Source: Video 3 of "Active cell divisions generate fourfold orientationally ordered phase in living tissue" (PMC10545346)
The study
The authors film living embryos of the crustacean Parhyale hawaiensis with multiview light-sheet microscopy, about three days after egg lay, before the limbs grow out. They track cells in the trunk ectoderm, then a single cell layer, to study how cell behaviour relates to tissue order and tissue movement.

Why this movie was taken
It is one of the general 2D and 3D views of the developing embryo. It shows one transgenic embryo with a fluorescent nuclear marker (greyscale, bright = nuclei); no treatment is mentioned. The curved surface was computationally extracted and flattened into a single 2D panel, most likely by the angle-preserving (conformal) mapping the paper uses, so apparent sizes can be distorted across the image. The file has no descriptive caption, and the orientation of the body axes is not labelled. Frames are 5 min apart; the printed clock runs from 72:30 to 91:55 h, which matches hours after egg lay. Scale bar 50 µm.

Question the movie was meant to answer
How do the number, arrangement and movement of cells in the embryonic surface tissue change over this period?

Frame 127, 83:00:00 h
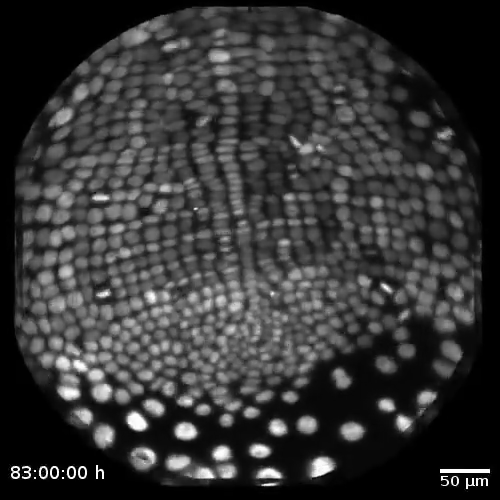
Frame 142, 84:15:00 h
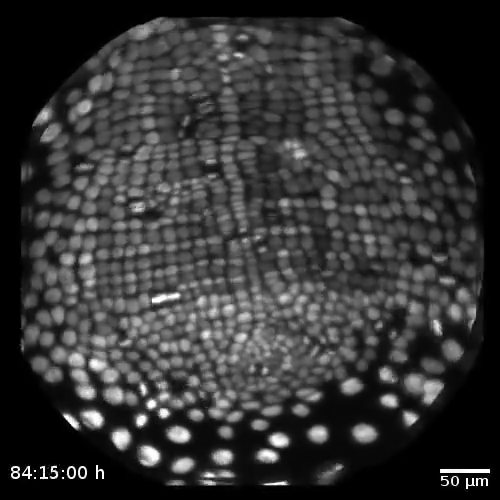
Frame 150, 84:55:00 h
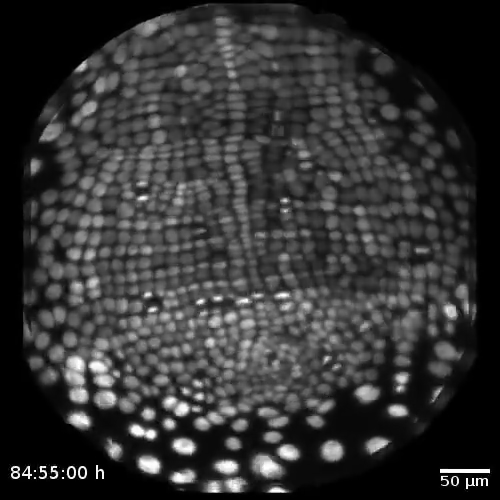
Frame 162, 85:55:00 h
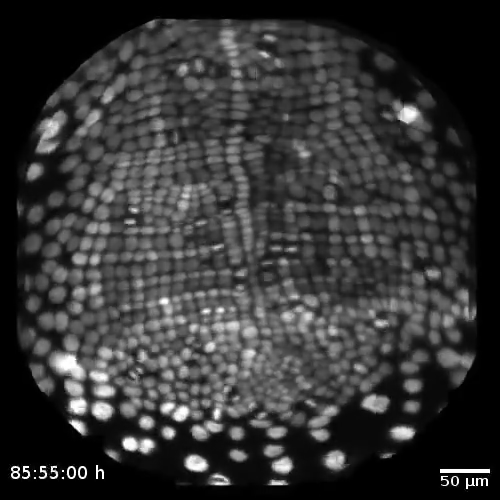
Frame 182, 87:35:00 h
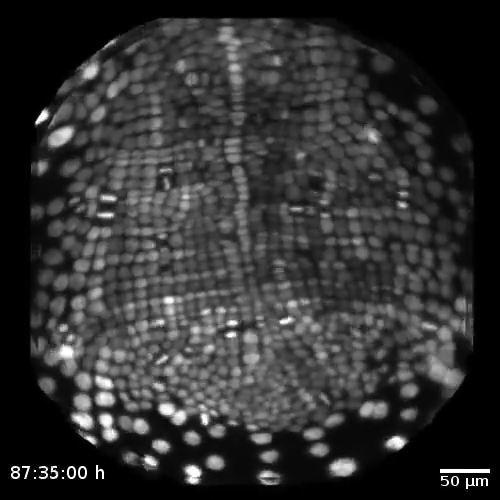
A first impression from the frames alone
Division order in the youngest rows partly reverses, running from flank toward and across the midline in two successive rows. The frames show two adjacent lateral cells in end-to-end metaphase plates (84:05-84:15). Plates then appear nearer the midline (84:40) and finally in a line reaching and crossing it (84:55-85:15). The next row does much the same at 86:45-87:35, and 89:40-90:05 shows a partial third case. Other work on this species describes spread mainly from the midline outward. A repeat in consecutive rows argues against chance. Neighbour-to-neighbour triggering or inherited cell age are inferred explanations. Far-lateral and opposite-flank cells sometimes divide early too, so it is not a single clean sweep.

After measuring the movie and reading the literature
Division rows can start off the midline
In one crustacean embryo, 3 of 3 scored young cell rows (one less securely assigned) had a pair of neighbouring cells to one side of the midline as the earliest scored division, but 0 of 3 then filled in as a sweep from flank to midline; the paper's own colour-coded row shows similar local leapfrogging inside a mainly midline-outward wave.

The tests that would settle cause come first: lineage or birth-time tracking, cell delay or ablation, and a second confirmed embryo. None could be run here, so only order is reported, in one embryo.

In Parhyale, each new ectodermal row divides once along the body axis to become two rows. The reader suggested that in two late rows this division runs from one flank toward and across the midline.

The starting event is real. In row A, two neighbouring cells about 84-98 pixels from the midline show end-to-end plates at 84:05-84:15 and separate at f143, before any other scored cell. Row B, directly behind, starts the same way at 86:45-86:55 on the same flank. The row before A has such a pair at 80:15, with only moderately secure row assignment. That is 3 of 3 scored rows. Some far-lateral plates could not be assigned to a row, including one at x about 105 simultaneous with the row B pair, so 'first' means first among scored cells. The 3D rendering shows the same events, so flattening does not create them.

The sweep is not real: 0 of 3 rows. In row A the next medial divisions go from near the midline back toward the pair (x230 f147, 213 f148, 200 f150); midline cells follow at about f152-153, while the opposite flank has already begun at x281. Row B is patchy. The preceding row has a separate near-midline start and a gap pair dividing at f122. Time shows no relation to distance from the midline (rho 0.04, 0.13, 0.00). Medial-cell trends are weakly in the reader's direction in A and B (-0.2, -0.32; 4 cells each) and opposite in Z, too few to decide.

The paper's colour-coded row (SI Video 6) is midline-outward overall (rho 0.83, origin chosen as the earliest cell), yet 7 of 18 neighbour steps are inverted; it does not start with a flank pair. The text calls waves midline-initiated, while Fig. 3e draws simultaneous onset over about ±40 µm with scatter. Wolff et al. report medial-to-lateral waves with variability, and one Orchestia row divides non-monotonically.

The best explanation, an inference, is loosely timed medial-to-lateral division with locally advanced cells. The recurrence of the leading pair on one side fits a clonal or age bias equally untested. What remains new is small: a same-side leading pair in three consecutive rows of one embryo.

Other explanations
1. Directed flank-to-midline wave by neighbour triggering (about 5%). For: pair first, midline late in A, weak negative medial trends in A and B. Against: 0 of 3 rows sweep; x230 precedes 213 and 200 in A; separate near-midline start in Z; opposite flank x281 has a plate by f148-150, before or with midline cells. The deciding test (ablation or delay) cannot be run.
2. Inherited cell age or clonal bias on one flank (about 20%). For: same flank and similar offset in 3 of 3 rows; synchronous neighbours, possibly sisters; patchy brightness. Against: nothing direct; birth times and parentage were not tracked. Needs lineage and more embryos.
3. Flattening or wrong-row artefact (about 5%). For: distorted map, tilted rows, row Z assignment only moderate, some far-lateral plates unassigned. Against: temporal order is independent of the map; same events in 3D; A and B contiguous.
4. Second-round divisions mistaken for first: unlikely for A and B, where a single-cell row becomes double.

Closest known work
Nearest: PMC10545346 (source, opened): same process; its plots and Video 6 contain the scatter and leapfrogging. What is left as new is only that the earliest scored division is a same-side off-midline pair in 3 of 3 consecutive rows of one embryo.
PMC5929908 (Wolff et al. 2018, Parhyale, passages opened): both waves medial to lateral; second-wave deviations and 'a certain degree of variability'. Differs: second wave, limb parasegments, no off-midline start.
PMC1702535 (Orchestia mandibular region, passages opened): in row E(0)p, p2 divides first with midline p0 about the same time, then p3, p5, p6, with p4 last. Same: non-monotonic, off-midline start, late gap. Differs: species and region.
Older Dohle and Scholtz lineage work was not accessible, so prior description is not excluded. Four searches.

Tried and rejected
Automatic plate detection: swamped by flat daughter nuclei; first version returned nothing. I first read row Z as a midline-first control, but earlier frames show its own flank pair at f94, so that was dropped. An earlier row (f56-86) seems to have a lateral pair first and gap cells x190-205 last, but row membership was too uncertain to count. Correlation with distance from the pair, and Video 6 distance from its first cell, are both biased by choosing the earliest cell as origin.

